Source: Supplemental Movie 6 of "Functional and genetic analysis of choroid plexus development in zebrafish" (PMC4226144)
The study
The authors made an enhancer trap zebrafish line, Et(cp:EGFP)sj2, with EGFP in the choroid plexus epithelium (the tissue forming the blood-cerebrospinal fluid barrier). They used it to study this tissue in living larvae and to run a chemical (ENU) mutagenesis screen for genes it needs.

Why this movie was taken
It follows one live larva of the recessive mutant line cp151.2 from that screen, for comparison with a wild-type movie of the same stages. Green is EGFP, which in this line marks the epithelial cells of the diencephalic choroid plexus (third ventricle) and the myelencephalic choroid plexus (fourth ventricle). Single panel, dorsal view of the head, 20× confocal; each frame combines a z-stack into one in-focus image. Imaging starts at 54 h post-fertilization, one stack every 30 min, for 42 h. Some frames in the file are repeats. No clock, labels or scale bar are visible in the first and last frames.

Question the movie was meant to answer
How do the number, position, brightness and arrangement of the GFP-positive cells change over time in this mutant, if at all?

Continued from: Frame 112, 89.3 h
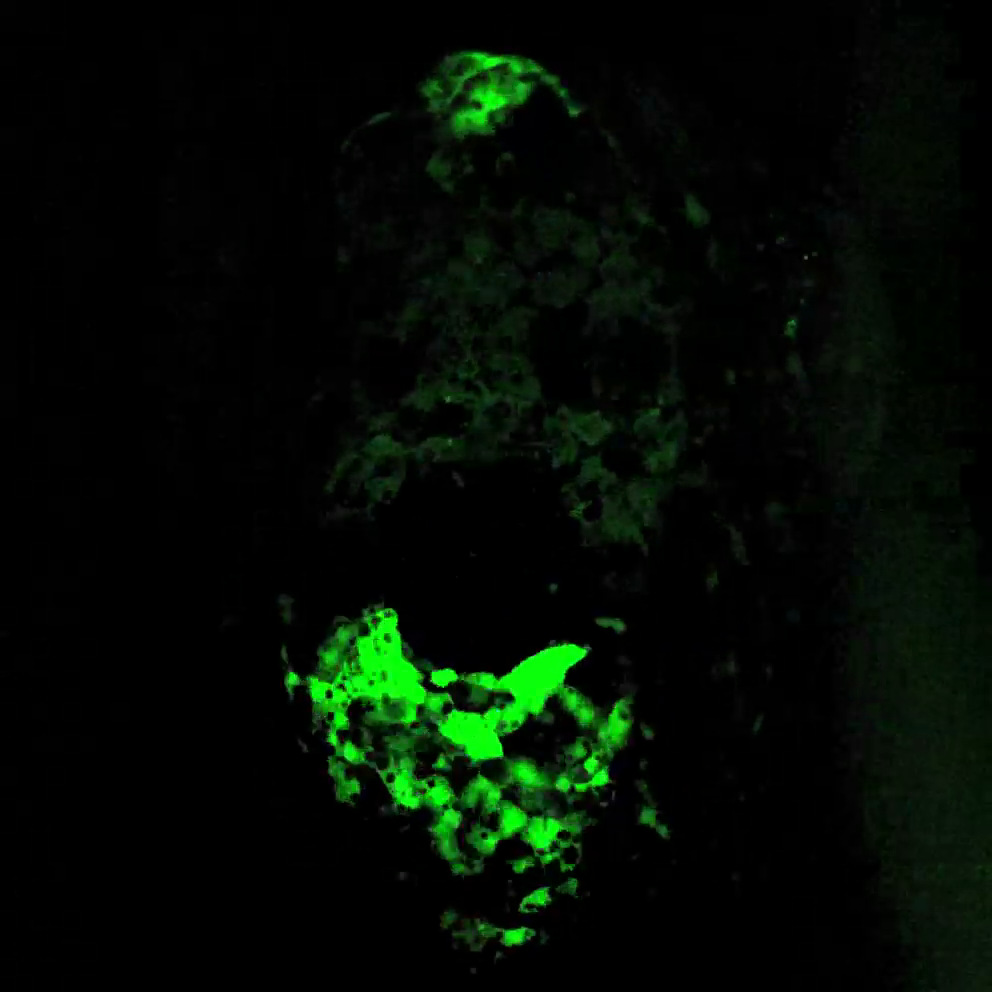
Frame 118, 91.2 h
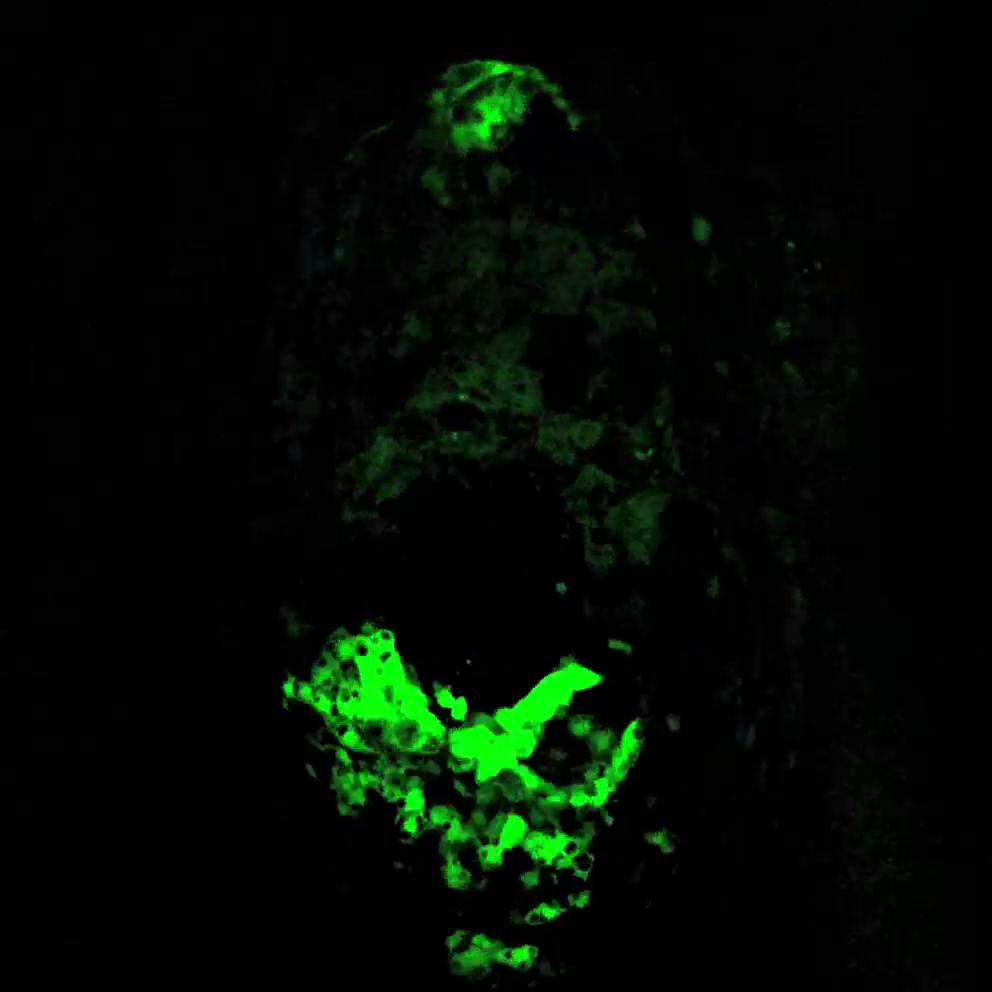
The mutant's hindbrain plexus epithelium is consolidating along its front-central margin, while the sheet behind stays open. The central and sparser-side cells drift only about halfway back from the fuller flank, so the 89.3 h sideways shift is partly reversed, and the whole field slides slightly rearward. By 90.3 h the central cluster meets the front-corner group, and they remain joined, forming one broad bright block by 91.2 h. The fuller flank's inner edge extends rearward and inward, leaving only a narrow gap to this block. Renewed adhesion and cell spreading are likely, but roof flexing could bring the groups together, and saturated EGFP hides any boundaries.

This is local joining without clear midline convergence: the outer flanks hardly narrow. A strand from the cluster to the sparser flank appears at 89.6 h, weakens, then returns as part of an arc around an unlabelled space, so that contact remains labile.

Rimmed holes persist on the fuller flank, while cells behind it look sparser and dimmer by 91.2 h, through stretching, focus or loss. The diencephalic plexus persists.

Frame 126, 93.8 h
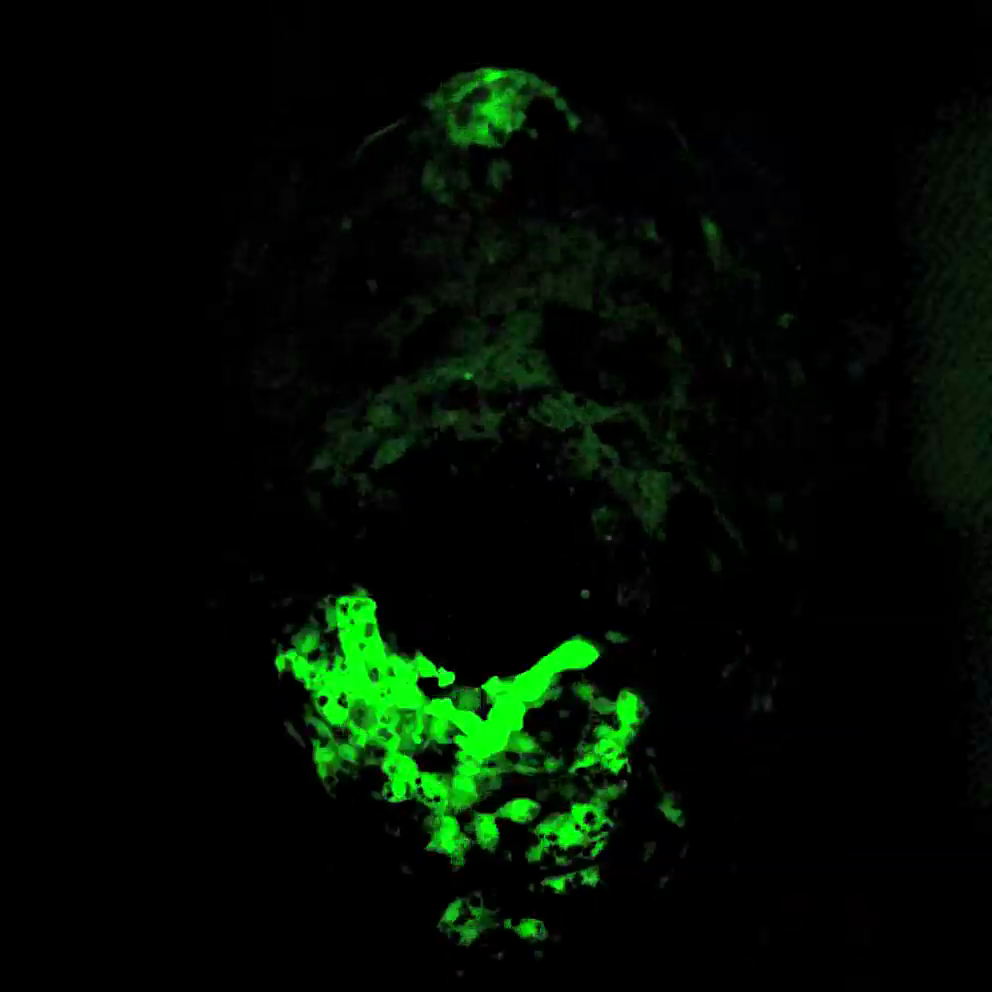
The mutant's hindbrain plexus epithelium links its two front groups across the midline, forming a continuous V-shaped front margin. From 92.2 h a short band joins the fuller flank to the central cluster and persists to 93.8 h, when the small midline lobe also touches the flank. The corner group is briefly marked off from the cluster at 92.2–92.5 h, then rejoins it, so boundaries remain hidden within this bright block. Cell spreading and adhesion probably build the bridge, but the outer flanks do not narrow, so this is still joining rather than convergence.

The whole field, rear cells included, moves forward by a similar amount while the diencephalic plexus shifts slightly back, which fits head pitching better than migration. Cells behind the fuller flank are bright again, weakening the loss I allowed at 91.2 h.

Elsewhere the epithelium stays open: the arc to the sparser flank thins, the rearmost patch separates into two, and rimmed holes persist. The diencephalic plexus shows more dark spaces, through thinning, fluid pockets or a changed view.

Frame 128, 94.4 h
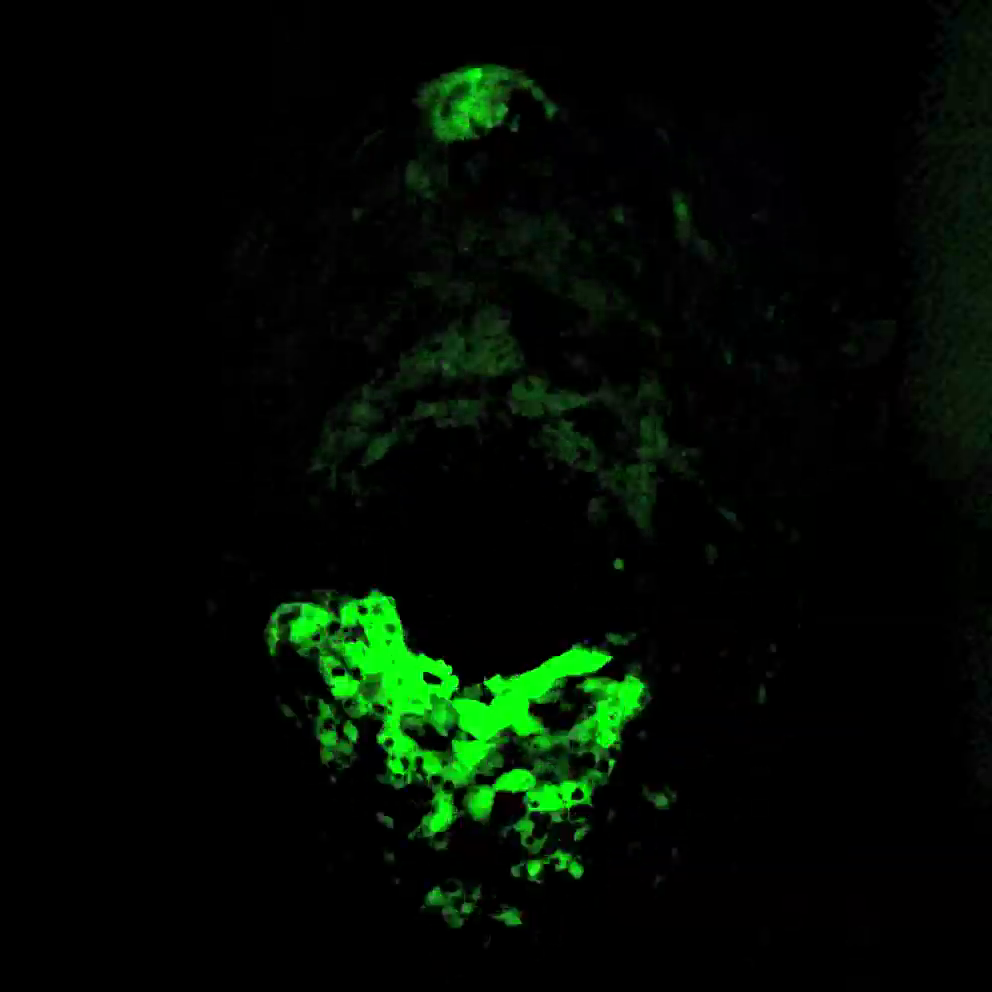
The mutant's hindbrain plexus epithelium shortens front to back in one imaging step, with the centre and rear moving up toward a front edge that stays nearly in place. The V-shaped front margin becomes shallower as the central cluster advances, and the ring-shaped rear cells close on the group ahead. Slackening of the roof or tissue contraction could do this, but the diencephalic plexus shifts sideways, so head tilt probably contributes. The outer flanks do not narrow, so this is again not midline convergence.

Contacts change with the shape. The midline lobe fuses more broadly with the fuller flank around a small unlabelled hole, while the band from the cluster shortens and now meets the flank mainly through dimmer cells, so that bridge, though kept, looks less secure than at 93.8 h. The fuller flank's outer front cells bulge forward beneath a curved rim, and a gap opens behind them, suggesting folding or local tearing apart. Rimmed holes persist; clear cell loss is not shown.

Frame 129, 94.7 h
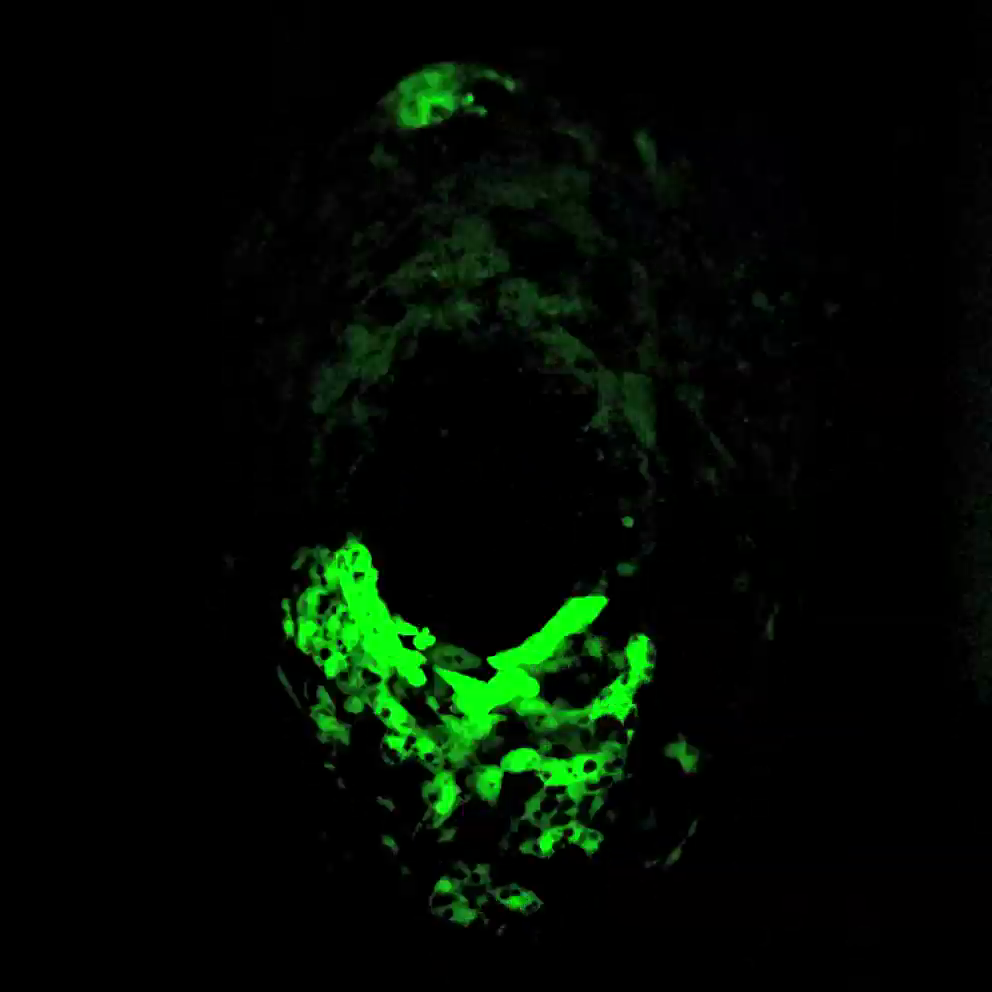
The mutant's hindbrain plexus epithelium lengthens again, undoing the shortening of the previous step, as the unlabelled space in front of it expands by about a quarter in half an hour and becomes a large rounded area. Both arms of the front margin move forward about twice as far as the centre and rear cells, while the rearmost patch barely moves, so the V deepens around the space. Midbrain background signal shifts forward even farther and forms an arch on its other side. Sudden ventricular swelling would push both borders this way; pitching of the head would too, and the sideways slide of the diencephalic plexus shows that the head has at least rolled.

The midline bridge opens: the central cluster now ends in a sharp point, separated from the fuller flank by a narrow gap, with one weakly labelled, spindle-shaped cell in front. Tension may have parted a weak contact, so the link of 93.8 h was not durable. On the fuller flank, the bulge and gap resolve into distinct cells, favouring a transient fold over the tearing I allowed at 94.4 h.

Rimmed holes persist, and the rearmost patch looks more lacy. The outer flanks hardly narrow, so midline convergence remains unproven.

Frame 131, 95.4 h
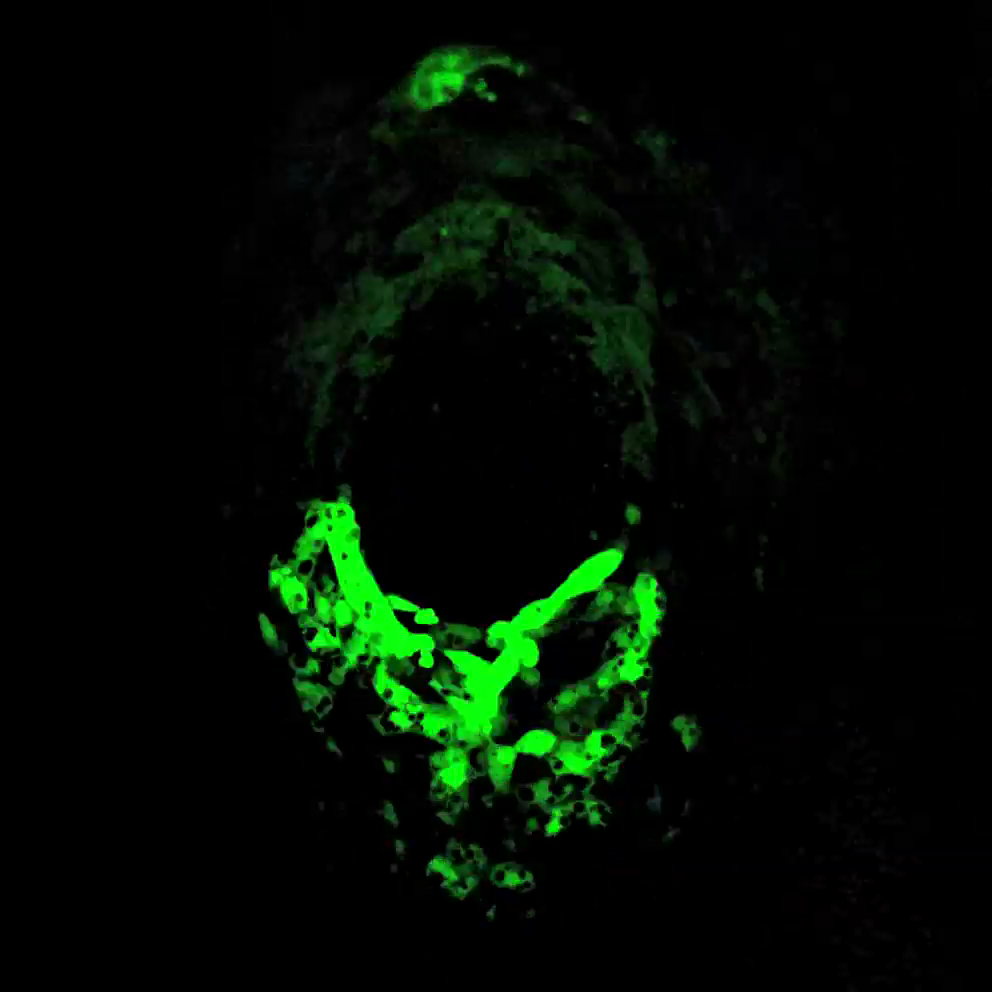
The mutant's hindbrain plexus epithelium is drawn out further in the one new stack of this interval, so the V-shaped front margin deepens again. Its arms move forward more than the rear cells, and the outer flanks spread slightly, the opposite of midline convergence. Midbrain background signal advances even farther, so the rounded unlabelled space grows a little more, to over twice its front-to-back length at 71.8 h. The diencephalic plexus shifts less, and partly back toward the midline, so head rotation is still involved; ventricular stretching and pitching both fit the rest.

Contacts respond unevenly. The corner group stays joined to the central cluster, but narrows near the midline as the cluster becomes more elongated front to back. The band from the cluster to the sparser flank breaks into weakly labelled cells around a wider space, while the gap to the fuller flank stays open beside the spindle-shaped cell. Weak contacts are probably pulled apart, or seen at a new angle.

Rimmed holes are now sharper in the outer fuller flank and rearmost patch, supporting vacuoles or fluid pockets; wholesale cell loss is not evident.

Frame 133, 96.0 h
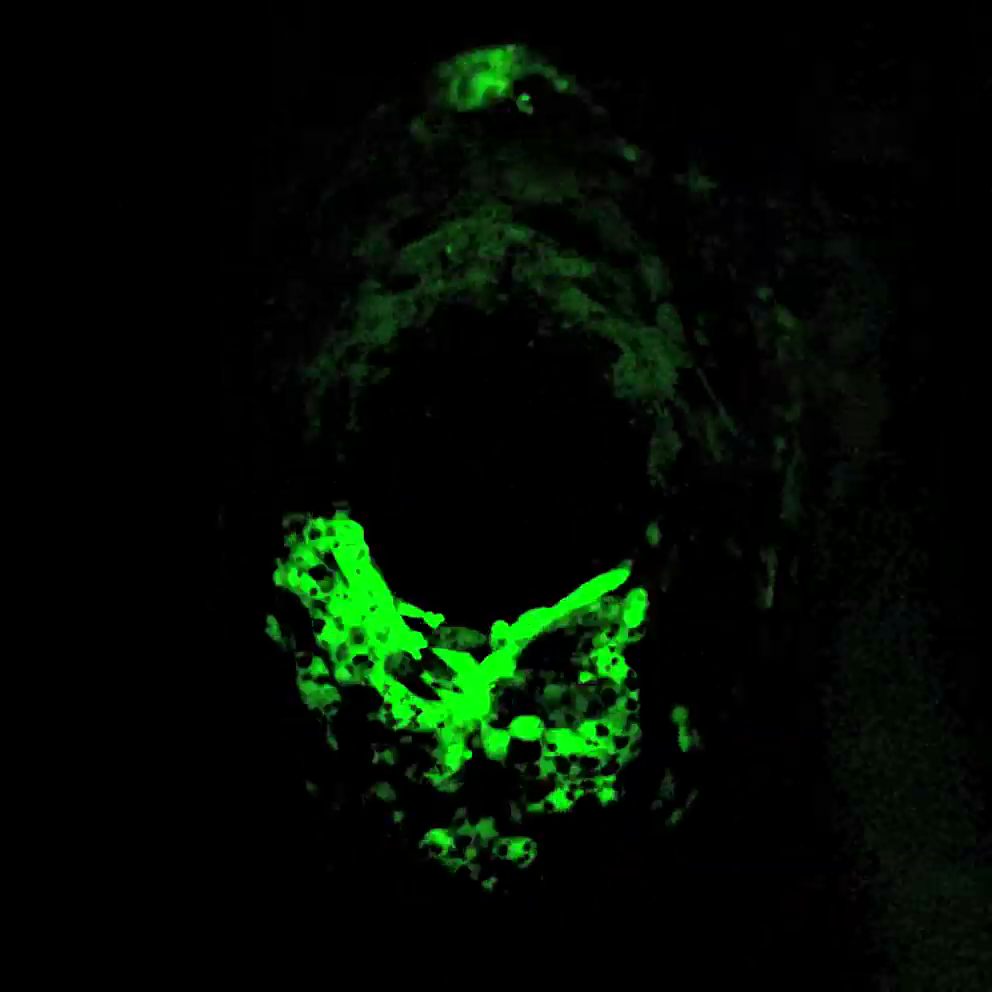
The mutant's hindbrain plexus epithelium ends the movie with an abrupt front-to-back shortening. The arms of the front margin move rearward and the rear cells and rearmost patch move forward, while the centre hardly moves front to back. Such opposed shifts fit roof slackening, and the unlabelled space in front shortens slightly, as a small fall in ventricular pressure would produce; the diencephalic plexus slides toward the sparser flank, so head rotation also contributes.

Crowding follows: the fuller flank's outer cells close against its front arm, the central cluster's point nearly regains that flank, and weakly labelled cells occupy the sparser flank's space, so the widening I noted at 95.4 h was reversible. The labelled cells look brighter, more plausibly from packing or focus than half an hour of new EGFP. Rimmed holes are now dense on both flanks. The flanks narrow slightly, too little to show convergence.

Over 42 h, labelled cells persist, brighten and join into a lacy, V-shaped network, but do not form a compact midline plexus. The wild-type larva does: its labelled field narrows to about half its starting width by about 72 h and stays as a tight midline cluster. By 96 h the mutant's field is roughly three times as wide, so failed gathering is probably the main defect, judged from one larva of each.

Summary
The choroid plexus epithelium lines specialised parts of the ventricle roof, where it secretes cerebrospinal fluid and forms a blood-fluid barrier. At 54 h, EGFP-positive cells are scattered across this mutant's hindbrain roof, and a midline patch marks the diencephalic plexus. From about 56 to 72 h, EGFP accumulates and cells join locally into a network, probably by spreading and adhesion, while the labelled field stays almost as wide. By 82.6 h the epithelium has shortened front to back and formed a rear band, but the band breaks from 85.2 h and the shortening is undone by about 88.4 h. Small pits appear from about 79 h, become rimmed holes and spread. Bright front groups then build a V-shaped margin (91.2–96.0 h), whose midline bridge opens and nearly recloses. Meanwhile the unlabelled space in front of the hindbrain plexus enlarges, mainly at 72–78 h and again abruptly at 94.4–95.4 h. Many rapid shifts reverse, so passive roof flexing or head tilt probably contributes.

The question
Brightness clearly rises in the hindbrain (54.0 versus 71.8 h), though later saturation prevents measurement. Arrangement changes from scattered cells to a network (71.8 h), a partly fused band (82.6 h) and a perforated V-shaped sheet (91.2, 96.0 h). Position changes mainly front to back, often reversibly; the flanks stay far apart, so no compact midline plexus forms by 96 h. The wild-type movie differs sharply: its labelled field falls to about half its starting width by about 72 h and then stays a tight cluster, so the mutant's is about twice as wide by 72 h and about three times by 96 h. Failure to gather at the midline is therefore probably the mutant feature, with one larva of each and different head tilt as the main limits. More cells become detectable early, but new EGFP can explain this, and merging prevents later counts. Labelled cells persist, though individual losses cannot be excluded.

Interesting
The unlabelled space between midbrain and hindbrain plexus grows more than twofold in front-to-back length (71.8 to 96.0 h), bordered by arched midbrain signal and the V-shaped margin. In wild type a much shorter gap, about a third as long, appears here. Ventricular swelling could be holding the flanks apart, but the mutant already fails to narrow before most of the growth; oedema, tilt or lost focus are alternatives. Confidence is high for enlargement, low for cause. Ventricular dye injection and optical cross-sections in mutants and siblings would test this; draining fluid would test whether pressure prevents gathering.

Rimmed holes spread from about 79 h and are dense by 96.0 h. Wild type has only one to three, at the plexus's rear tip, and a few are also visible late in another mutant of the screen (cp140.2), so abundance rather than presence sets this larva apart. They could be vacuoles, trapped fluid or unlabelled cells, and might reflect faulty transport or stress. Confidence is high that they persist, low about identity. Membrane and lysosome markers, electron microscopy and death stains would distinguish these.

The diencephalic plexus loses its visible rear ring between 82.6 and 91.2 h. Its rear lobes also fade in wild type, so this alone is not a defect; there, however, the front part becomes a solid wedge, whereas the mutant's turns mesh-like and looks reduced at 96.0 h. Cell loss, reporter decline or displacement is possible; confidence is low. Nuclear-labelled three-dimensional tracking would help.

